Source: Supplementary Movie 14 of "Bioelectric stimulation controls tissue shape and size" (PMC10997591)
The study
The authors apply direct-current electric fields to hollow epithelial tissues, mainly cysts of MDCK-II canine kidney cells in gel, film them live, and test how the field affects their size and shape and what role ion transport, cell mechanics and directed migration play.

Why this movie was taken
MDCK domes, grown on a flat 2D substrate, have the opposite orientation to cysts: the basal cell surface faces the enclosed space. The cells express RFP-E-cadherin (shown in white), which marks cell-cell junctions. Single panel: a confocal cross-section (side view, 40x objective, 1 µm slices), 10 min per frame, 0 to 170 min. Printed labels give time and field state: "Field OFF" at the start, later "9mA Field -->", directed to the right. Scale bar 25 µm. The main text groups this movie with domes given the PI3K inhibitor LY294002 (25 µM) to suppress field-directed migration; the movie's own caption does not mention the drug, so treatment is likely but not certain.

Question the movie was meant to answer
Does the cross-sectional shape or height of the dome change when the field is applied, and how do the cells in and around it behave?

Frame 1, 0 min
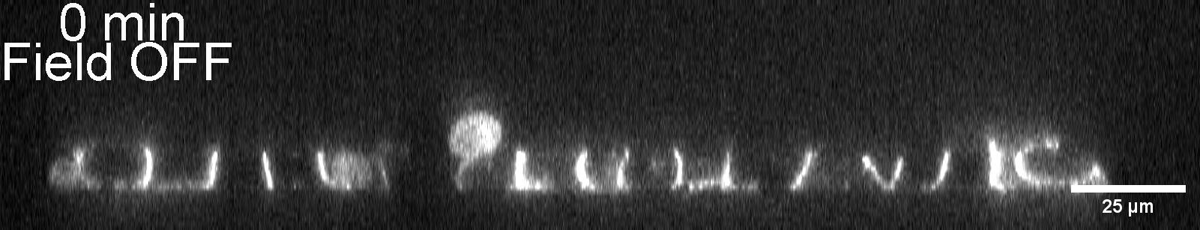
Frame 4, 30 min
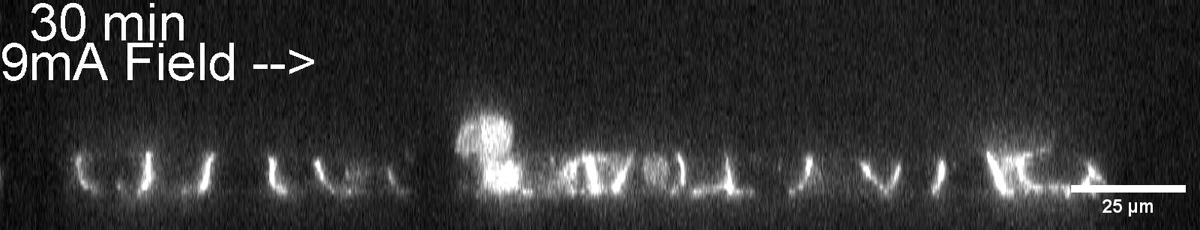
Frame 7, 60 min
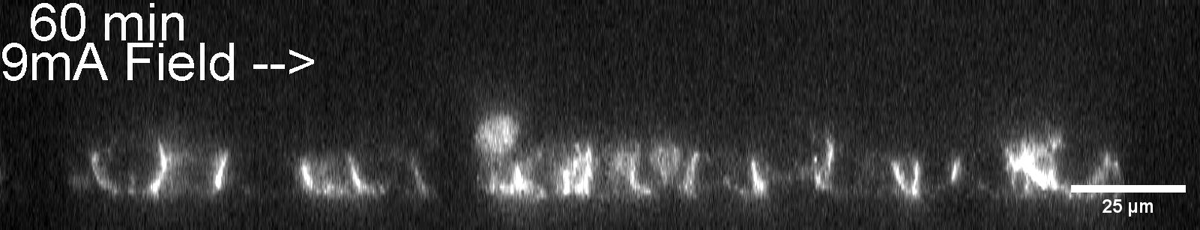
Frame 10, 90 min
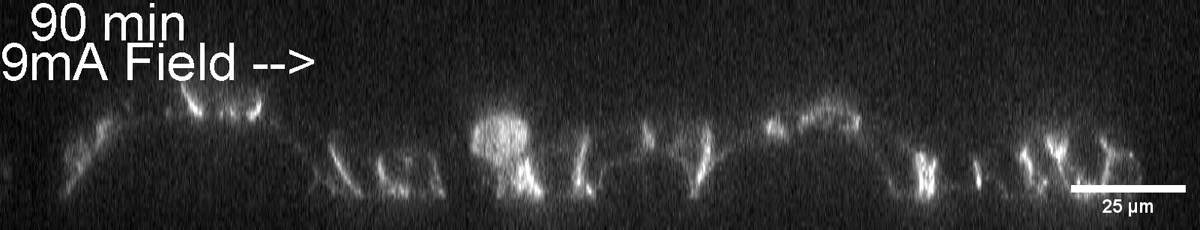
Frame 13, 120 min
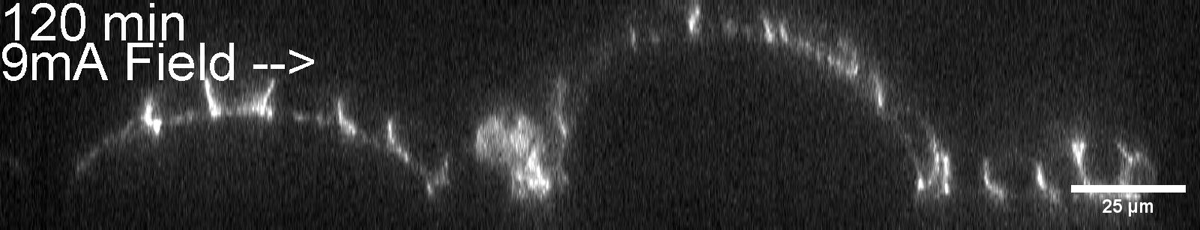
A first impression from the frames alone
Several separate cavities open nearly together after a delay of about 20-40 min of field, in a sheet that was flat before. Seen: the sheet is flat at 0-30 min and nearly flat at 40 min. A first hint of lift appears right of centre at 50-60 min. The left dome lifts abruptly at 70 min, and a third blister is open by 90 min. The sites lie tens of µm apart and do not spread from one starting point. Established: doming needs apical-to-basal salt and water transport to exceed leak, plus local loss of adhesion. Inference: a sheet-wide change (transport, pressure under the cells or adhesion) probably builds up until the weakest sites detach, so the delay could be the time to reach a peeling threshold rather than the time to switch on transport. One untreated-by-field control is missing, so spontaneous doming at a permissive time remains possible.

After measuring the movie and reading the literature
Fluid blisters open after field begins
In one side-view section, a flat kidney-cell sheet lifted at four places 20 to 60 minutes after an electric field came on, but in a companion movie domes reappeared with much the same delay after the field was switched off, so the delay does not show that the field or a pressure threshold sets the timing.

First, what is missing or went against the idea. Whether a peeling threshold sets the delay needs matched flat sheets without field, and pressure or adhesion measurements; these files have neither. The nearest test went against it. In Movie 13, untreated domes vanish under the field, and after it is switched OFF 47 of 53 sites come back with a median onset of 40 min, 31 of 47 at 20-60 min. The same lag thus occurs with no field present. That sheet was recovering from hours of stimulation, so it is not a perfect control.

The observation itself mostly holds, in one section of one movie. After correcting a focus step, all four sites are flat to 40 min. Right lifts weakly at 50 min, far right at 60, left at 70, and middle at 80-90, against about 1 µm noise. The delay is therefore 20-60 min and the spread 30-40 min, wider than the first reader wrote. The far-right pocket was missed: it rises to 5 µm and falls back to about 1 µm by 100 min. Middle and right fuse by 100 min, and one cavity spans the section by 150. Only left and right, about 130 µm apart, are clearly separate starts, and only in this plane.

A field effect on domes has some support. In Movie 15, dome area fell in 8 of 8 crops during field-off and rose in 6 of 8 between 60 and 70 min, shortly after field on; 2 of 8 fell. Focus changes confound part of this. It concerns domes already present, not flat sheet, so the contrast 'existing domes fast, flat sheet slow' is across samples and untested.

The sheet also moves. Parts of it shift towards the cathode at about 8-17 µm/h from the first field interval, before any lift, while the centre mostly moves less. The movie's caption notes low migration near the dome. Whether this motion helps peeling is unknown.

Known work already explains the core: MDCK sheets pump fluid basally to about 100-250 Pa, and this peels them from weakly adhesive areas. The source paper's Supplementary Fig. 19d-e shows a dome-free monolayer becoming three domes under the field. What is left as new is a time course: order, delay, a single transient pocket and fusion. The readable peer-review pages held no reviews.

I rate it a new case of a known kind, with the threshold reading possible but weakly supported.

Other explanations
1. Spontaneous doming or recovery from handling/perturbation, not caused by field (~30%). For: Movie 13 field-off return, 47 of 53 sites, median 40 min; detected domes 7->53 at 300-370 min; samples are moved to the bioreactor before imaging; only 3 field-off frames in Movie 14. Against: Movie 15 dome area fell in 8 of 8 crops field-off and rose in 6 of 8 at 60->70 min (focus-confounded); Supp. Fig. 19d-e.

2. Peeling threshold sets the delay (~15%). For: existing domes in Movie 15 respond within 15 min of field on, Movie 14 flat sheet 20-60 min. Against: no pressure or adhesion data; field-off return shows the same delay.

3. Slow build-up of transport without threshold (~25%). Not excluded; Movie 15's early response argues against it weakly.

4. Field-driven sheet motion starts peeling (~15% as main cause). For: cathode-directed shift begins at 30->40 min, before any lift. Against: the paper ties migration to deflation, and untreated Movie 13 domes vanish under field.

5. Domes entering from outside the section (~20% for at least one site, compatible with the others). Left lift begins with an en-face bright patch at 70 min. Untestable.

6. Focus or drift artefact (<3%): heights reach 15-35 µm against about 1 µm noise.

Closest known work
Nearest opened: PMC10997591 (source): Supp. Fig. 19d-e, several domes from a dome-free sheet under field. What is left as new is only the time course in one section: order, delay, one transient pocket, fusion.
PMC10329037 (opened): MDCK sheets delaminate from low-fibronectin footprints by apico-basal pumping. Same peel-at-weak-sites; no field, 24-48 h, patterned sites.
PMC10690596 (opened): spontaneous domes start as fluid peels the sheet off. Same mechanism; no field.
PMC9050750 (opened): MDCK-II pump apical to basal to a stall pressure of ~100-250 Pa; domes similar. No opening delay.
PMC6934680 (opened): 100-300 Pa across epithelial barriers, including MDCK domes.
PMC8445475 (not opened) and PMC12238380 (not opened): coarsening and fusion of lumens; abstracts only.

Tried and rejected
First basal-edge traces were contaminated by the printed label and dark columns; replaced by a check, itself unreliable after 140 min when the reference lifts. Whole-window phase correlation replaced by local correlation, ignoring fits below 0.7; x420-640 at 20->30 min failed.
Withdrawn from my first draft: 'new lifts' in Movie 15 (the sites were already raised or blurred) and the use of the 55->60 min comparison, which crosses a focus step; now 60->70 min.
Against my reading: Movie 15 crops p1 and q1 fall (ratios 0.39-0.91 across settings); 65->70 min rises in only 4-5 of 8; Movie 13 field-off delay matches Movie 14.
Cap volumes (13,400->53,700 µm³) assume axial symmetry and do not show fluid transfer. The Movie 13 segmenter detects about 52 domes at start and end and 2-7 after prolonged field, so it sees visible cases. No paper on electrically stimulated domes other than the source came up; limited search.

